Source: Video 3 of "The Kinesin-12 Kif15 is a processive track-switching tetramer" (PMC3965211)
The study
The authors purify full-length human Kif15 and its spindle-targeting factor hTpx2 from insect cells and use single-molecule fluorescence, a laser trap and biochemistry to ask how the motor is built and how it behaves on microtubules.

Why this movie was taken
It is part of the single-molecule TIRF work on motors in places where microtubules meet. There are no cells: GMP-CPP-stabilised, polarity-marked microtubules are fixed to glass by antibodies, and hKif15-eGFP (1-10 nM, 2 mM ATP, 25°C in the general protocol) is added. Cyan: hKif15-eGFP. Red: microtubule seed. Yellow: microtubule extension. By the methods, microtubule positions come from single images taken before and after the time-lapse, so only cyan is followed in time. A cyan arrowhead marks the motor being followed; the TRACE label (A in the first frame, E in the last) names the section of its path. One panel, 2 frames per second, clock 0.5 to 180.0 s. Scale bar 5 µm.

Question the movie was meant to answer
How does an individual hKif15 motor behave over time among several microtubules, including where they meet?

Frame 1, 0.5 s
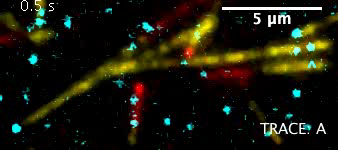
Kinesin-12 hKif15 is a mitotic motor that helps build and maintain the bipolar spindle. Its head domains hydrolyse ATP to step along tubulin, in other work mainly toward the plus end. Here the system is reduced to purified motor, ATP and fixed tracks. GMP-CPP keeps the microtubules from depolymerising and antibodies hold them to the glass, so a motor that moves should be carrying itself along rather than riding a sliding filament. Each microtubule's seed and extension mark its polarity, although here neighbouring filaments lie so close that I cannot confidently assign every seed to its extension.

The test is what one motor does when it reaches an end or a meeting point: stop, detach, pass through, turn back or change tracks. Changing tracks would probably need a second microtubule-binding site, or a spare head that reaches across.

At 0.5 s the followed hKif15-eGFP sits on the upper of two nearly parallel extensions, toward their outer ends. Its track runs inward to a junction where another extension converges, so several routes are available. Other motors sit on microtubules, but many spots lie away from any visible filament, probably stuck to the glass. One frame cannot show whether the followed motor is walking, diffusing or paused.

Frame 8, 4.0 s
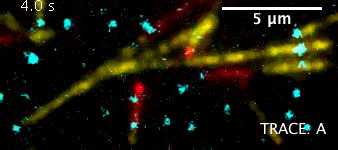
The followed hKif15 appears to be walking along its extension, inward toward the junction. It covers roughly 0.5 µm in 3.5 s, about 0.14 µm/s, in small shifts that all go the same way. Diffusion would be expected to wander back and forth, so ATP-driven stepping is the better reading, though this run is short. With the usual 8 nm kinesin step, that speed would mean about 17 steps per second. If the motor is moving toward the plus end, as in other work, this track's plus end lies inward, which the crowded polarity marks do not let me check.

A second hKif15 on the same filament has stayed put, perhaps paused or inactive, and the walker has now closed on it until their signals merge. That does not show contact, because TIRF cannot separate motors a few hundred nanometres apart. The next frames should show whether the walker stalls there or gets past, perhaps on another protofilament.

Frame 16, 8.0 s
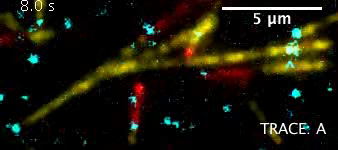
The followed hKif15 seems to keep walking inward and to be getting past the stationary motor rather than stalling behind it. Their shared signal is most compact around 5.5-6.0 s, when the two positions probably coincide. By 7.5 s it stretches along the filament, with its leading part on the junction side, as expected if the walker is emerging ahead. The marked position advances about 0.6 µm in 4 s, roughly 0.16 µm/s and close to the earlier pace, which strengthens the case for directed stepping. A sidestep onto another protofilament, or passage along a different one from the start, could explain this, but TIRF cannot resolve either. The signals still overlap, so they may have exchanged roles; clear separation would settle whether it has passed.

Another hKif15 appears near the bend beyond the junction by 5.5 s, stays put, and is gone by 7.5 s. It probably bound from solution and detached without a run, although bleaching could also end its signal. Not every binding event therefore leads to visible walking.

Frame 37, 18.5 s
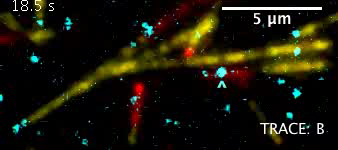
The walking hKif15 has got past the stationary motor, and its run then ends. By 11.5 s the two signals have separated, with the walker ahead on the junction side and the other spot staying put. A swap of roles cannot be strictly excluded, but an obstacle bypassed is the simpler reading. The walker covers about 0.7 µm more from 11.0 to 16.0 s, roughly 0.14 µm/s, so directed stepping continues.

Its signal is last seen at 16.5 s, and by 17.0 s its place is empty. It probably detached near the inner end of that brighter stretch, though bleaching would look the same.

At 17.0 s TRACE B begins on an hKif15 on a neighbouring seed, about 2.2 µm away. Crossing that in 0.5 s would need over 4 µm/s, some thirtyfold the walking speed, and no spot bridges the gap, so it did not step across. TRACE B may follow a different motor newly bound from solution; detachment and rebinding of the first is possible. I therefore do not count this as a track switch.

The new motor shifts about 0.5 µm toward the junction from 17.0 to 18.0 s, too fast for its likely stepping rate, then almost stops. It may slide weakly bound before its heads engage.

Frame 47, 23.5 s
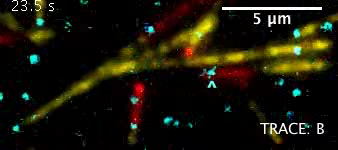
The followed hKif15 on the neighbouring seed is probably walking, so whatever its origin, it is an active motor rather than protein stuck to glass. It moves about 0.5 µm in 5 s, roughly 0.1 µm/s, somewhat slower than the first run; its small shifts all go the same way, with brief holds, which favours ATP-driven stepping over diffusion. It heads toward the seed end nearer the junction, where a dimmer hKif15 stays put; by 23.5 s their signals merge. This sets up a second encounter between a walker and a stationary motor, but does not yet show contact or passing.

A second mobile hKif15 is on the far arm beyond the junction. It lies at the arm's outer tip at 18.0 s and moves about 0.6 µm inward by 23.5 s, roughly 0.1 µm/s. That is walking speed and fits a motor that landed near the tip and steps toward the bend, although its signal is dim and drift of a weakly held motor is possible.

Around 21.0-22.5 s, patchy hKif15 signal appears at the junction, shifts position between frames and is gone by 23.0 s. The shifts are too large for one motor at walking speed, so one or more motors may be diffusing weakly bound, or binding and releasing repeatedly. The motors on the vertical seed hold the places they have had since the start.

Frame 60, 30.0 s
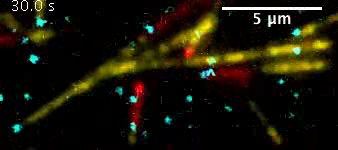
The followed hKif15 walks to the inner end of the seed, stalls there, and may then cross to the neighbouring extension. It advances about 0.25 µm by 25.5 s, then barely moves until 29.5 s. It holds its place as one compact signal with the stationary hKif15, so it may be kept bound at the filament's end or blocked by the other motor. Either way, reaching the end does not make it let go at once.

By 30.0 s the shared signal at the seed end has weakened but persists, while an hKif15 appears on the extension, roughly 0.7 µm away, where there was none at 29.5 s. The marker now follows this one, but the TRACE label goes blank, so the authors give this step no section of its own. One motor leaving as another arrives nearby makes a transfer more plausible than the earlier 2 µm jump. The gap still probably exceeds one motor's reach and is too far to walk in 0.5 s, so release and quick rebinding, or a fresh motor from solution, remain possible.

On the far arm, the motor that had moved inward goes back to the outer tip by 27.5 s and is lost. About 0.4 µm of this return falls between 23.5 and 24.5 s, faster than walking, so it probably slipped or diffused back at first. hKif15 can thus move both ways along a microtubule, if this is one molecule.

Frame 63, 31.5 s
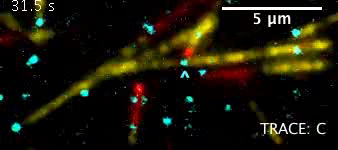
The hKif15 that arrived on the extension holds its place until 31.0 s without a run, so directed movement that would mark it as a walker has not appeared. Its signal strengthens by 30.5 s, which could be firmer binding, a second motor or fluctuation.

By 31.5 s that place is almost empty. A compact hKif15 now lies about 1.4 µm along the same extension toward the junction, beside the end of a short seed, and TRACE C begins. Covering this in 0.5 s would need nearly 3 µm/s, some twentyfold the walking speed, so stepping is excluded. Sliding while weakly bound would need unusually fast diffusion. Release and rebinding, or loss of one motor and arrival of another, fit better.

A dim hKif15 remains at the neighbouring seed's end, which leaves the proposed transfer unproven. Another hKif15 appears beside the far arm, about 0.3 µm off it, so it is more likely on the glass than on the track; it does show that fresh motors keep arriving from solution. Whether the marked motor walks from here, near a meeting point, is the next test.

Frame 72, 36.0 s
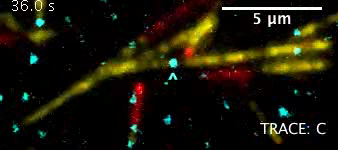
The marked hKif15 walks from its new position, passing the test set at 31.5 s: whichever molecule it is, it is active. It advances about 0.55 µm in 4.5 s, roughly 0.12 µm/s, with brief holds and no clear reversal. This matches the first run in speed and direction, so ATP-driven stepping is again the best reading. If both runs used the same filament, they would support a plus end lying inward.

The motor has left the short seed's end behind without stopping or turning onto it. It now crosses a stretch where the extension is dim, and its steady progress suggests that the track continues there.

Elsewhere, the hKif15 beside the far arm is gone by 32.0 s, so it made only a brief visit. The motor at the neighbouring seed's end fades to intermittent signal after 32.0 s, through unbinding or bleaching. The meeting with the converging extension still lies ahead.

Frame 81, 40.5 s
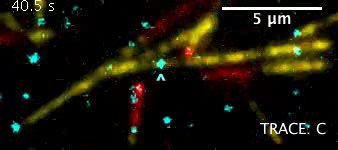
The marked hKif15 keeps walking along the dim stretch of extension toward the junction, in the same direction as before. It advances about 0.6 µm in 4.5 s, roughly 0.13 µm/s, matching both earlier runs on this path. Its progress is uneven: it holds briefly around 37.5-38.5 s and moves on to 40.0 s, but at 40.5 s it lies about 0.15 µm back. The backward shift is a few times the position error and could be a slip or a brief loosening of its grip. Because net progress continues forward, directed ATP-driven stepping still fits better than diffusion. The holds could be brief stepping pauses or obstacles on the lattice.

At 39.5 s faint hKif15 signal extends from the motor toward the converging extension, and by 40.5 s the spot is compact again. One such frame cannot show the motor reaching across, and a passing molecule or noise is as likely.

The hKif15 on the parallel extensions and the vertical seed stay put, so many bound motors are not walking. No track switch has occurred yet.

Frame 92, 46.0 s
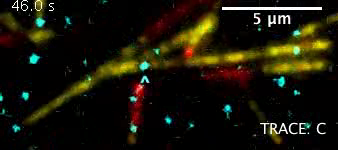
The marked hKif15 walks on to the inner edge of the meeting zone, where the dim stretch of extension gives way to a brighter one, still without detaching or reversing. It advances about 0.8 µm in 5.5 s, averaging 0.14 µm/s as before, but unevenly: it barely moves until 41.5 s, covers roughly 0.6 µm between 42.5 and 45.0 s (about 0.24 µm/s), then nearly stops. The faster phase is larger than position error, so the motor's speed probably does vary within a run, through pauses or changes in stepping rate. The latest hold could reflect a filament end or crossing there, but it is too short to distinguish from an ordinary pause.

Signal near the converging extension flickers, notably at 43.5 s, without forming a run. On the lower parallel extension, another hKif15 appears around 41.5 s and is gone by 45.0 s, again without a clear run. The marked motor's choice of track is still unseen: straight on and merging paths overlap here.

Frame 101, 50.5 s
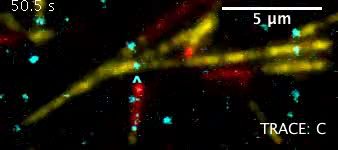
The marked hKif15 moves on past the inner edge of the meeting zone, so its hold at 46.0 s was a pause or slow phase rather than arrest at a filament end. It creeps forward until 47.5 s, then moves more clearly to 50.5 s, covering about 0.4 µm in all, or 0.09 µm/s. This is slower than its earlier average but always in the same direction, so it is probably still stepping. Crossing filaments or lattice obstacles could slow it, but so could ordinary pausing.

The motor is now at the start of the brighter stretch and does not turn toward the vertical seed, whose end lies about 1 µm to its side. Whether it stayed on its own filament or moved onto an overlapping one is still unresolved.

On the converging extension, an hKif15 seen at 46.0-46.5 s is gone by 47.5 s, a brief binding. The signal about 1.3 µm away, which brightens at 50.5 s, has flickered in that same place since the start, so it is an hKif15 that stays bound and blinks, or a site that is repeatedly revisited, rather than a new arrival. It makes no run.

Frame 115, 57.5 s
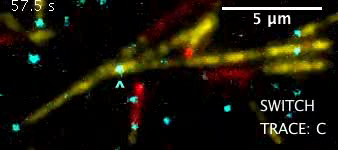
The marked hKif15 walks through the bright stretch to the place where the converging extension merges with its own, and here the authors' SWITCH label appears. It covers about 0.85 µm in 7 s, averaging 0.12 µm/s without detaching or reversing. Most of this is at 0.1-0.2 µm/s until 55.0 s; the motor then slows to roughly 0.06 µm/s just before the label. That slowing could come from a crossing lattice or from binding both filaments at once, but earlier pauses on this path looked similar.

The label is the authors' reading; the motor's position alone does not yet show a transfer, because both filaments lie within one unresolved signal. The spot also looks brighter from 53.0 s, through fluctuation or perhaps another motor joining. Its next direction, onward along the merged track or back out along the converging extension, would be more informative.

The hKif15 on the converging extension fades to intermittent signal without a run, while the motors on the outer extensions stay put.

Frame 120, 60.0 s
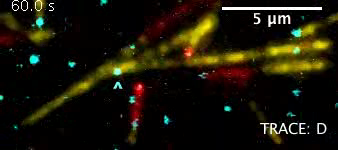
The marked hKif15 pauses through the authors' SWITCH interval, then probably resumes walking in its earlier general direction, onto the bend where the shared track begins. From 57.5 to 59.0 s it makes no net progress; a shift of about 0.1 µm back and forth at 58.0 s is close to position error. It then advances roughly 0.15 µm by 60.0 s, too little to establish a run. It does not turn back out along the converging extension.

TRACE D begins at 58.5 s, apparently marking the authors' transfer onto another filament. A pause there would fit a motor binding both lattices before releasing one, but the merged signal hides which filament it holds. Its signal also dims at 58.5-59.0 s and recovers, through eGFP blinking, a companion leaving or, less likely, one motor replacing another. Recovery in the same place favours a motor that stayed bound. Sustained walking down the outer arm would show that it remains active beyond the meeting point.

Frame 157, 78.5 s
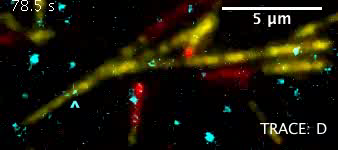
The marked hKif15 is still active after the authors' switch: it walks out along the arm beyond the bend, the sustained run I had been waiting for. It covers about 2.4 µm in 18.5 s, averaging 0.13 µm/s with no visible reversal, though it rests for about 2 s near 75-77 s. Its speed on either side of the meeting zone is about the same, so the same ATP-driven stepping probably carries it throughout. This still does not prove a transfer, because a motor staying on a continuous filament could take the same path.

The motor's signal is weak from about 66.5 s and almost vanishes at 72.5 s, then returns by 73.5 s slightly further out, where steady walking would put it. Blinking of a bound motor explains this better than replacement. If it is one motor since 31.5 s, it has walked nearly 6 µm, or over 700 steps of 8 nm, so it is highly processive.

Flickering hKif15 signal persists close to the arm's outer tip, either end-bound or stuck to the nearby glass. The walker has about 3 µm left, so its arrival should show whether it stops or lets go.

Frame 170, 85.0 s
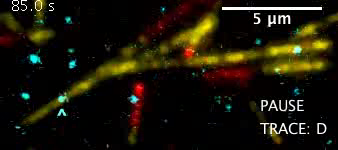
The marked hKif15 walks further out along the arm, then stops partway, where the authors' PAUSE label appears. It covers about 0.75 µm in 6.5 s (0.12 µm/s, its usual pace) without reversing. Progress is uneven: roughly 0.3 µm between 79.5 and 80.5 s, a hold to 81.5 s, then steady advance to 84.0 s and no measurable movement to 85.0 s.

About 2 µm of filament remains ahead, and no other hKif15 or crossing microtubule is visible there, so this is neither end arrest nor an obvious collision. A lattice defect, an unlabelled obstacle or a temporarily inactive bound state could cause it. Staying bound while not advancing suggests that attachment does not require continuous stepping.

The hKif15 signal just beyond the arm's tip strengthens at 80.5-81.5 s and is nearly gone by 83.0 s. Its offset from the visible tip favours binding to glass. Other hKif15 spots appear briefly on the vertical seed and converging extension without runs. Whether the paused motor restarts is the next test.

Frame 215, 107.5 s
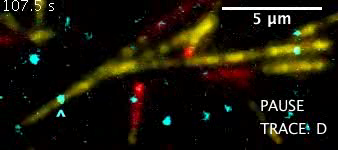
The marked hKif15 stays paused for the whole interval, bound to the arm without measurable progress. From 85.0 to 107.5 s its position changes by less than 0.1 µm, while a motor stuck to the nearby glass also stays put, so drift is not hiding movement. At its usual pace it would have covered nearly 3 µm, past the arm's tip, so this is a far longer arrest than the brief holds earlier.

Other motors were walking in the same 2 mM ATP, so ATP shortage is unlikely; an inactive bound state or a local block fits better. The motor does not wander, so it is held tightly rather than diffusing on a weak tether. In other work, Kif15 has a second microtubule-binding region outside its heads, which could help hold it. Its signal varies but never disappears, favouring one retained motor.

Elsewhere, a very bright hKif15 signal, probably a cluster, lands on the converging extension at 95.0 s and stays until 97.0 s. It then shifts about 0.6 µm along the filament toward the meeting zone by 98.0 s and is lost by 98.5 s. That is several times walking speed, so it was probably sliding weakly bound before it let go. Another bright signal, at the vertical seed's end at 100.0 s, is soon gone.

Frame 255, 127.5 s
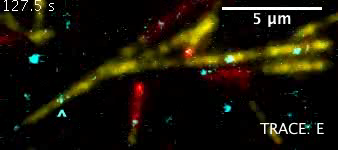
The marked hKif15 remains paused on the arm, now for about 43 s, and the authors end the pause with a second SWITCH label, from 125.5 to 127.0 s; TRACE E begins within it, at 126.5 s. They therefore read the motor as changing filament here, while it is stationary on the arm and far from the meeting zone. The movie alone does not show this, because only one filament can be resolved at this place; a second one bundled alongside would look the same. At its usual pace the motor would have covered over 5 µm, so a long-lived, tightly bound but non-stepping state still fits. Being attached to two filaments at once is now a further candidate for what held it.

Its signal weakens around 109.5-113 s and recovers, then fades strongly at 124.5-126.5 s, when it also shifts about 0.1 µm toward the junction before returning. The signal dimmed at the first SWITCH too. Blinking, a change in how the motor sits on the lattice, or exchange in the same place could each explain this.

The shift is too small to show a direction. Outward movement from here would fit either a restart on the same filament or a transfer to a neighbour; inward movement would mean a reversal.

Another hKif15 binds the first motor's path by 114.0 s and also stays put, so landing in ATP does not guarantee walking.

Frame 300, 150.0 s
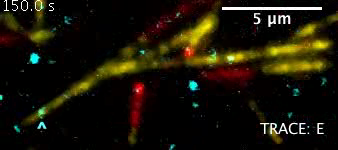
The marked hKif15 starts moving outward again at about 130.5 s, some 46 s after it stopped and 3 s after the authors' second SWITCH label ends, so its paused state was reversible and the small inward shift during the switch was not the start of a reversal. It advances about 1.2 µm by 150.0 s, averaging only 0.06 µm/s, about half its earlier pace. Progress is uneven: roughly 0.4 µm by 136 s, a hold until about 139 s, then gradual acceleration to about 0.09 µm/s. The consistent direction still favours ATP-driven stepping over diffusion.

On the authors' reading, the motor escapes by stepping onto a second filament bundled in the arm; the unchanged direction would then mean that both filaments point the same way. Without a transfer, it may have cleared an obstacle, perhaps by changing protofilament, or left an inhibited conformation. Repeated short returns to that state, or drag from a second binding site, could explain the slow recovery. Its signal dims at 134-139 s and recovers; the continuous path favours one motor, but replacement during the pause cannot be excluded.

On the first path, the stationary hKif15 that the walker bypassed is lost after 130.5 s, having held one place since the start: a very long-lived static binding. About 1 µm of arm remains ahead of the marked motor, so its behaviour at the tip is the next test.

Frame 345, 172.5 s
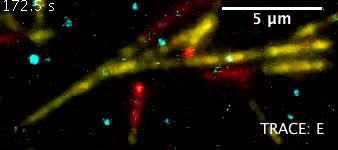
The hKif15 on the arm holds for about 10 s, walks on, and is lost about 0.5 µm before the visible tip, so this interval does not show whether a microtubule end holds or releases it. The authors' arrowhead is gone by 153.5 s, but an hKif15 is still bound at the same place and stays there until about 161 s. It then moves roughly 0.4 µm outward by 168 s, about 0.05 µm/s, and stops. Its signal flickers but follows one continuous path, with a bright phase at 165.5-167.5 s, so one slow, blinking motor is the best reading; a second motor joining could explain the brightening. The signal fades to almost nothing by 171.0 s and the arm is empty by 172.5 s, through unbinding or bleaching. Pausing and slow outward stepping thus recur after the long arrest.

No lasting hKif15 signal builds up at the arm's visible tip.

Near the bend, hKif15 appears at 153.5 s, is seen faintly in between, and lies about 0.5 µm inward at 157.5 s. That fits walking at about 0.12 µm/s in the opposite direction, perhaps on an antiparallel filament, but separate bindings could look the same. The long-bound motor that landed on the first path by 114 s still stays put.

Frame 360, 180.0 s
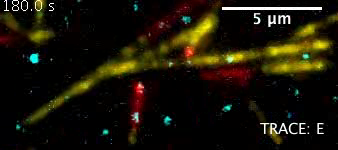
No hKif15 resumes the followed walk: the arm stays without a persistent motor, so the movie ends without showing what the followed motor would do at the tip. Flickering signal returns about 0.4 µm beyond the visible tip, where earlier signal was also seen. This still suits glass binding better than motors collecting at a microtubule end.

Other hKif15 molecules keep binding without visible runs. One appears on the converging extension at 176.5 s and is gone by 177.5 s, while several signals on the vertical seed come and go. Another, present from 176.5 to 180.0 s, lies between the parallel extensions, about 0.5 µm from each, so it is probably stuck to glass. The motor on the first path has now stayed bound without walking for over a minute.

Overall, the movie supports processive walking, bypass of an obstacle and a long but reversible pause. Passage through the meeting zone is clear, but transfer between filaments, both there and at the end of the long pause, rests on the authors' two SWITCH labels.

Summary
Purified hKif15 turns ATP hydrolysis into steps along fixed microtubules, and here it walks processively but irregularly. The first marked motor walks inward at about 0.14 µm/s from 0.5 to 16.5 s and passes a stationary hKif15 by 11.5 s. At 17.0 s the marker jumps 2.2 µm to a neighbouring seed, too far to step in 0.5 s. The motor there moves to the seed's inner end and stalls; by 30.0 s a marked motor is on the adjacent extension. At 31.5 s the marker jumps again, and from there one apparently continuous walk runs through the meeting zone, labelled SWITCH at 57.5 s, and out along the far arm at about 0.13 µm/s. The motor stops mid-arm around 84 s and stays bound for about 46 s. The authors label a second SWITCH at 125.5-127.0 s, and from about 130.5 s it walks outward again at roughly half its earlier pace. It holds from about 151 to 161 s, moves 0.4 µm further and is lost by 171 s, about 0.5 µm before the visible tip. Meanwhile, many other motors bind without walking.

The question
Partly answered. An active hKif15 walks, pauses for times ranging from about a second to 46 s, resumes in the same direction and can pass a bound motor (4.0-11.5 s). It also passes through a place where microtubules meet without detaching: it enters at 46.0-50.5 s, pauses at 57.5-59.0 s and walks out by 78.5 s. The authors mark two switches, one in the meeting zone and one at the end of the long pause (125.5-127.0 s). Neither is visible as a change of filament, because the alternative tracks overlap or cannot be resolved, so both rest on the authors' labels. The jumps at 17.0 and 31.5 s are too fast for stepping, and the 30.0 s transfer is unproven. One identity throughout cannot be shown, nor can the marked motor's behaviour at the arm's tip.

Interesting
1. The long pause ends around the authors' second SWITCH, and the motor then recovers slowly (130.5-150.0 s, about 0.06 µm/s). It may have been held by two bundled filaments at once, by an obstacle, or by an inhibited conformation. I am confident of the pause, less of one identity, and unsure of the cause. Testing a motor lacking the proposed second binding region, and comparing pauses on single and bundled filaments, would separate these.

2. Walking and static hKif15 share a track: one stays on the outer extension from 0.5 to 130.5 s while another passes it. This could mean distinct active and inactive states, or damaged protein. Coexistence is clear; the cause is not. Photobleaching step counts and dwell times with ATP, ADP or AMPPNP would test it.

3. Not all movement on the arm goes outward. One hKif15 goes from the arm's tip about 0.6 µm inward at 18.0-23.5 s and back by 27.5 s, partly faster than walking, and another near the bend moves about 0.5 µm inward at 153.5-157.5 s. This could be stepping on antiparallel bundled filaments, a motor that reverses, or weakly bound diffusion. Confidence is moderate for the first and low for the second. Faster imaging on well-separated, polarity-marked microtubules would decide.

